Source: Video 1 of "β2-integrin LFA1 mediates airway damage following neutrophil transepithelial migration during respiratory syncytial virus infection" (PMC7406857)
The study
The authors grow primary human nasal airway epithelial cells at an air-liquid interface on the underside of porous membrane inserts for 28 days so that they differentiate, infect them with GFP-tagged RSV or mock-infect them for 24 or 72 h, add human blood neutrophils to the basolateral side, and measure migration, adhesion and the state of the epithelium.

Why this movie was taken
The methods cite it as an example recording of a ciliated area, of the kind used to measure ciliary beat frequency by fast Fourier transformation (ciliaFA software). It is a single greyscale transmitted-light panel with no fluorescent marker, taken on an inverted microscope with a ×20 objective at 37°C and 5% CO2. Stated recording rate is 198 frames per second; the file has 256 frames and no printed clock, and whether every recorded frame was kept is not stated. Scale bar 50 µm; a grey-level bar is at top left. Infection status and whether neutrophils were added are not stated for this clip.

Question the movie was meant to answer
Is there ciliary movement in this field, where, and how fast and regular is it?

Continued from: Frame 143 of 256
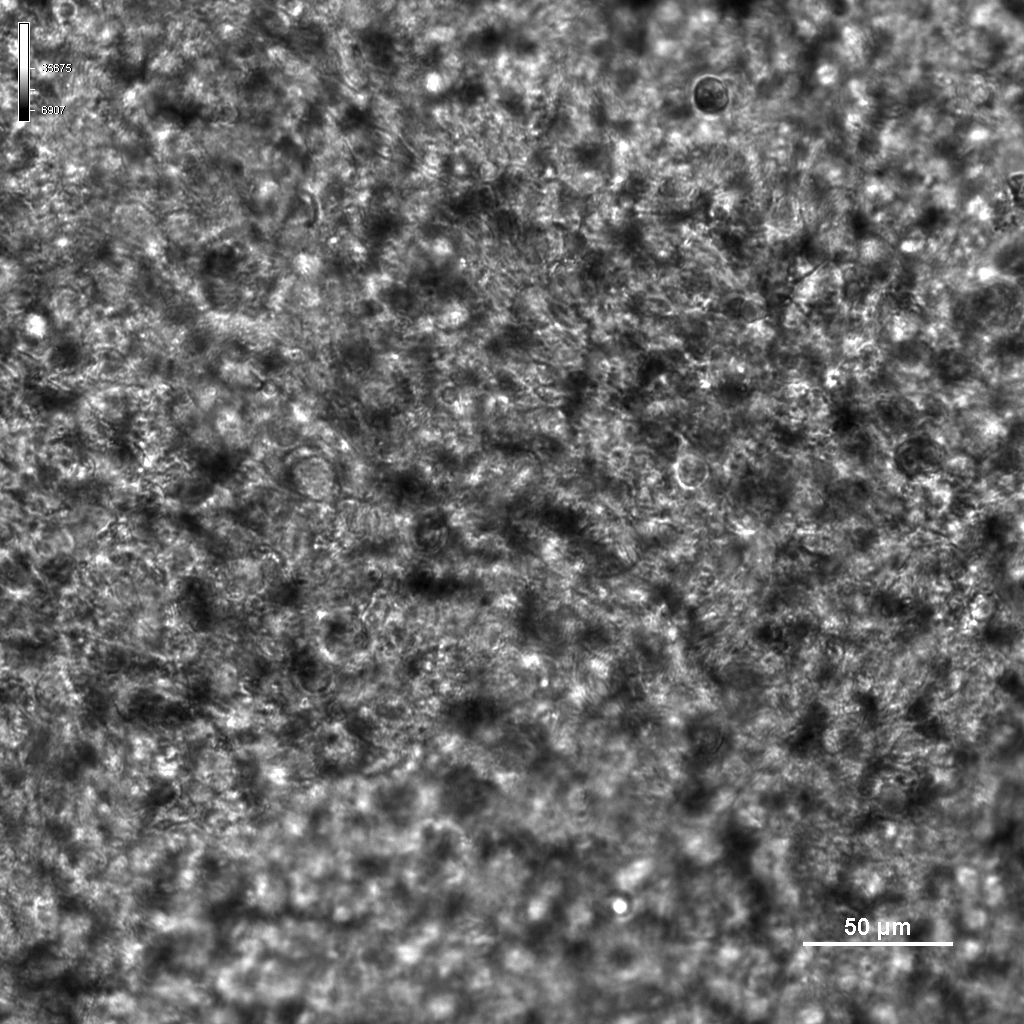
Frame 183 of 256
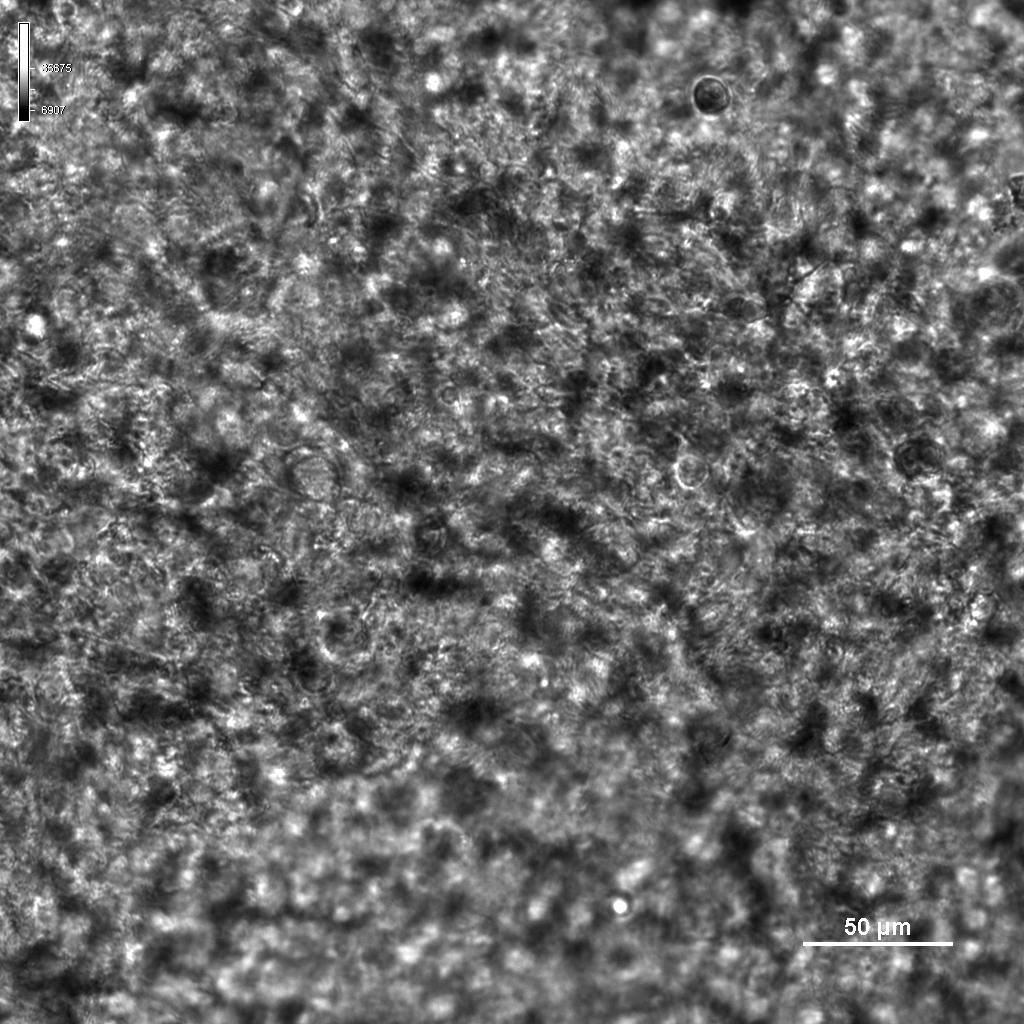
The ciliated cells keep beating in the same steady state through these 200 ms or so, about two strokes at 11 Hz. Grains and streaks still change in place over the same cells on both the left and the right, with no new quiet patch. Dynein motors need continuous ATP, so this persistence suggests a maintained energy supply, though under a second is too short to test endurance.

Fine lines cross the interior of the rounded cell left of centre at frame 183 while its outline holds, but this is a repeat rather than a new state: the lines also sharpened near frames 151 and 167 and faded between. That spacing of about 16 frames, roughly 12 Hz, suits cilia passing over the cell, or bending the light through it, once per beat. The stripes beneath it dim slightly but do not disappear.

The tailed cell remains in place after about 0.9 s, when flow of tens of µm per second would have carried a free cell 10 µm or more. This strengthens the case for attachment or trapping, but weak transport remains possible.

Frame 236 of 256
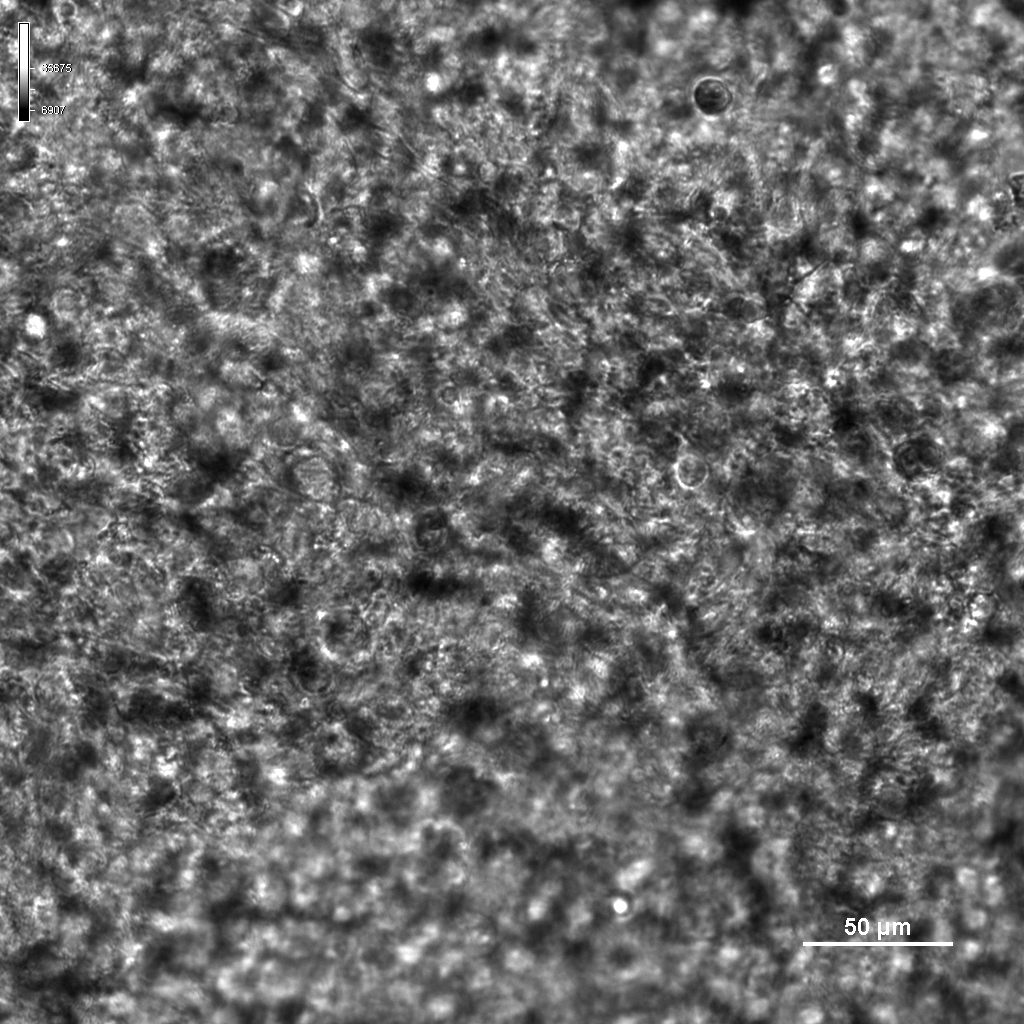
The ciliated cells keep beating in the same steady state through these 270 ms or so, about three strokes. Grains and streaks still rearrange within the same patches on both sides of the sheet, while cell-sized features hold their places. Beside the dark-rimmed round cell, the grains at frame 236 partly match their arrangement 18 frames earlier and are least alike at the half-beat between, so a beat near 11 Hz is well supported there, provided the stated frame rate holds. The dark-rimmed body still rocks by about 0.3 µm in the same rhythm and returns to its place each time.

The tailed cell remains in place after about 1.2 s, and the free-looking round cell near the top wanders by up to about half a micrometre, less regularly than the dark-rimmed one. Vigorous local motion without visible transport fits cells held in mucus or attached, or cilia too poorly aligned to drive net flow. I see no shedding or new gap.

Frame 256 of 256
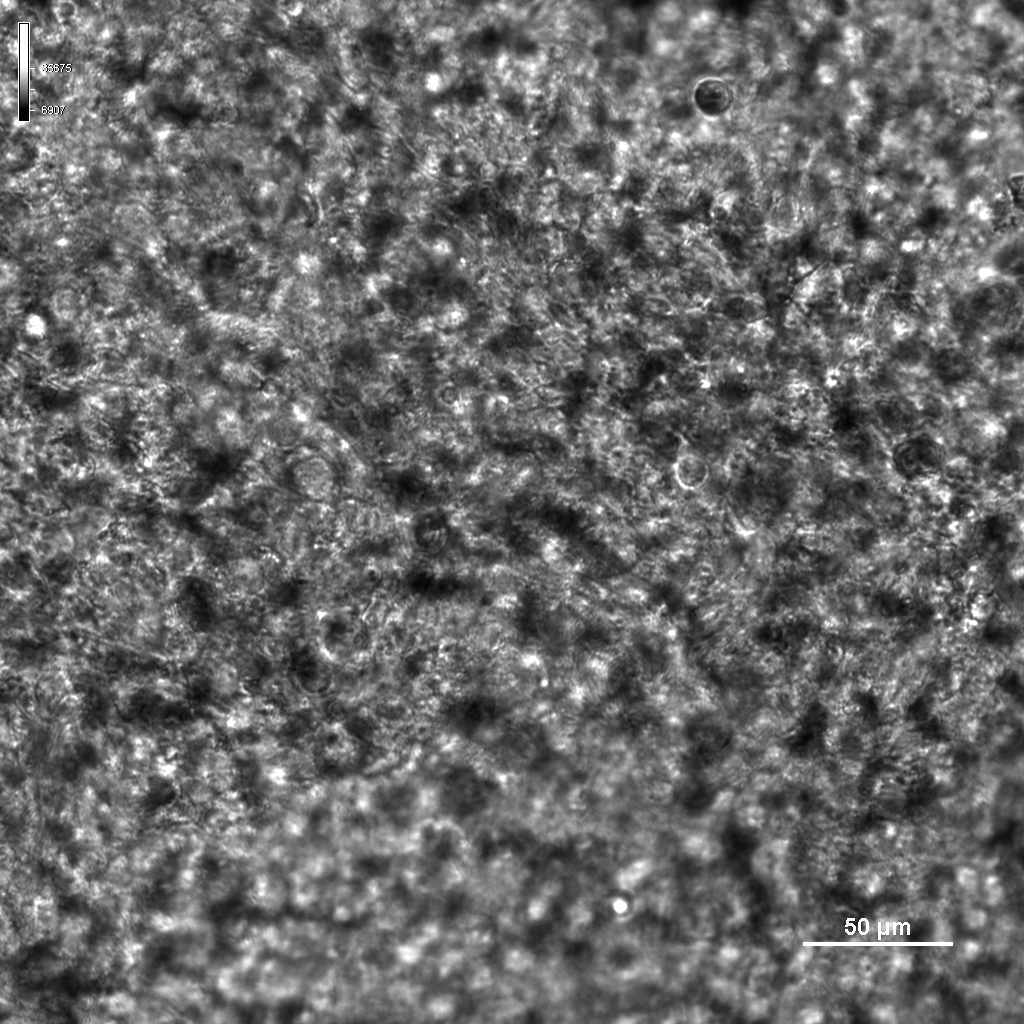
The ciliated cells complete one more beat, or a little more, in these last 100 ms. The grains beside and below the dark-rimmed round cell regroup by frame 254 into nearly the arrangement they had at frame 236, after looking quite different at frame 245, half a beat in between. The tailed cell and surrounding cell pattern stay fixed. The fine lines inside the rounded cell left of centre fade, partly return near frame 250 and fade again within an unchanged outline, consistent with cilia altering the light path through or above it once per beat.

Over about 1.3 s, rapid anchored motion with a beat near 11 Hz is therefore well supported. It covers the left of the sheet as well as the upper right, and persists in scattered patches of the blurred lower area. Visible motion alone does not show effective mucus transport, nor does it tell us whether this epithelium was infected, since ciliated cells can keep beating at a normal rate during RSV infection.

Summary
The ciliated cells of this cultured nasal epithelium beat throughout the 1.3 s clip. Dynein motors burn ATP to slide axonemal doublets, and anchored cilia bend back and forth while the cell bodies stay put. From the first 20 ms (frames 1-5), fine grains and streaks changed over a stationary cell mosaic. The field's texture was least like its start around frame 10 and came back closest to it at frames 18-19, after one beat. Motion spread over most of the sharp part of the sheet, as strong on the left as in the upper right, with one especially vigorous patch beside the dark-rimmed round cell near the right edge. Near that cell, one structure makes 14 regular excursions between frames 12 and 244 (0.06-1.23 s). The whole insert did not shake. Activity stayed level, with no start, stop, spread or fatigue, and I saw no shedding, new gap or clear mucus transport. Infection status and the identity of the round bodies remain unknown.

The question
The movie answers this well. Ciliary movement is present: about 70% of the field carries a beat-frequency signal, or about half under a stricter cutoff. That covers roughly 80% of the upper two-thirds and, in scattered patches, about 40% of the blurred lower area, where defocus may hide more. Blurring by the optics makes these figures an upper guide to ciliated area. Active spots peak at a median of 10.8 Hz, with the middle half between 9.3 and 12.4 Hz and a resolution of 0.8 Hz. This resembles the 10.8-13.7 Hz means reported for related nasal cultures, mock or RSV-infected before neutrophils were added (PMC7307165), so the rate cannot reveal infection. At the sampled site the mean period is 17.9 frames (range 16-19, spread 0.9), or 11.1 Hz, so beating there is regular; the field as a whole mixes rates. All rates assume 198 frames per second. No duplicated or skipped frame is evident, but uniform thinning of the recording cannot be excluded.

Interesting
First, the excursion near the dark-rimmed cell is asymmetric: it darkens over about 8 frames (40 ms), then recovers in about 4 (20 ms), spending about a third of each cycle displaced. This could reflect a slow recovery stroke and a fast power stroke, or simply how the cilia cross the light path. Confidence in the asymmetry is good, in its cause low. Side-view imaging at higher magnification would test it.

Second, coordination is local. Around that site, cilia share its rhythm closely within about 6-10 µm, roughly one cell, and synchrony is mostly lost by 15-20 µm. One patch about 16 µm away runs nearer 14 Hz, while features up to about 20 µm away on the other side keep step. In nearly half of the active 13 µm patches the pattern travels in a preferred direction, but these directions align only weakly across the field. That fits weak net transport, although single strokes can also look like travelling waves. Confidence is good for local synchrony, low for its effect on flow. Tracking beads over the surface would test it.

Third, the dark-rimmed body rocks by about 0.3 µm in time with the 11 Hz beat, the round cell near the top wanders by about 0.7 µm less regularly, and the tailed cell moves by less than 0.1 µm. Cilia may be jostling the first two while mucus or adhesion holds them, and the third may be embedded. Confidence is good for the motion, low for the cause. Washing, mucolytic treatment, and neutrophil and epithelial markers would help.

Fourth, another recording from the paper (Supplementary Video 2) opens on this same group of cells, flipped, and later shows the sheet breaking up and leaving bare areas. The epithelium here is therefore probably at the start of that sequence, still intact and beating; neither clip states its treatment, so the cause of the later loss cannot be read from them.

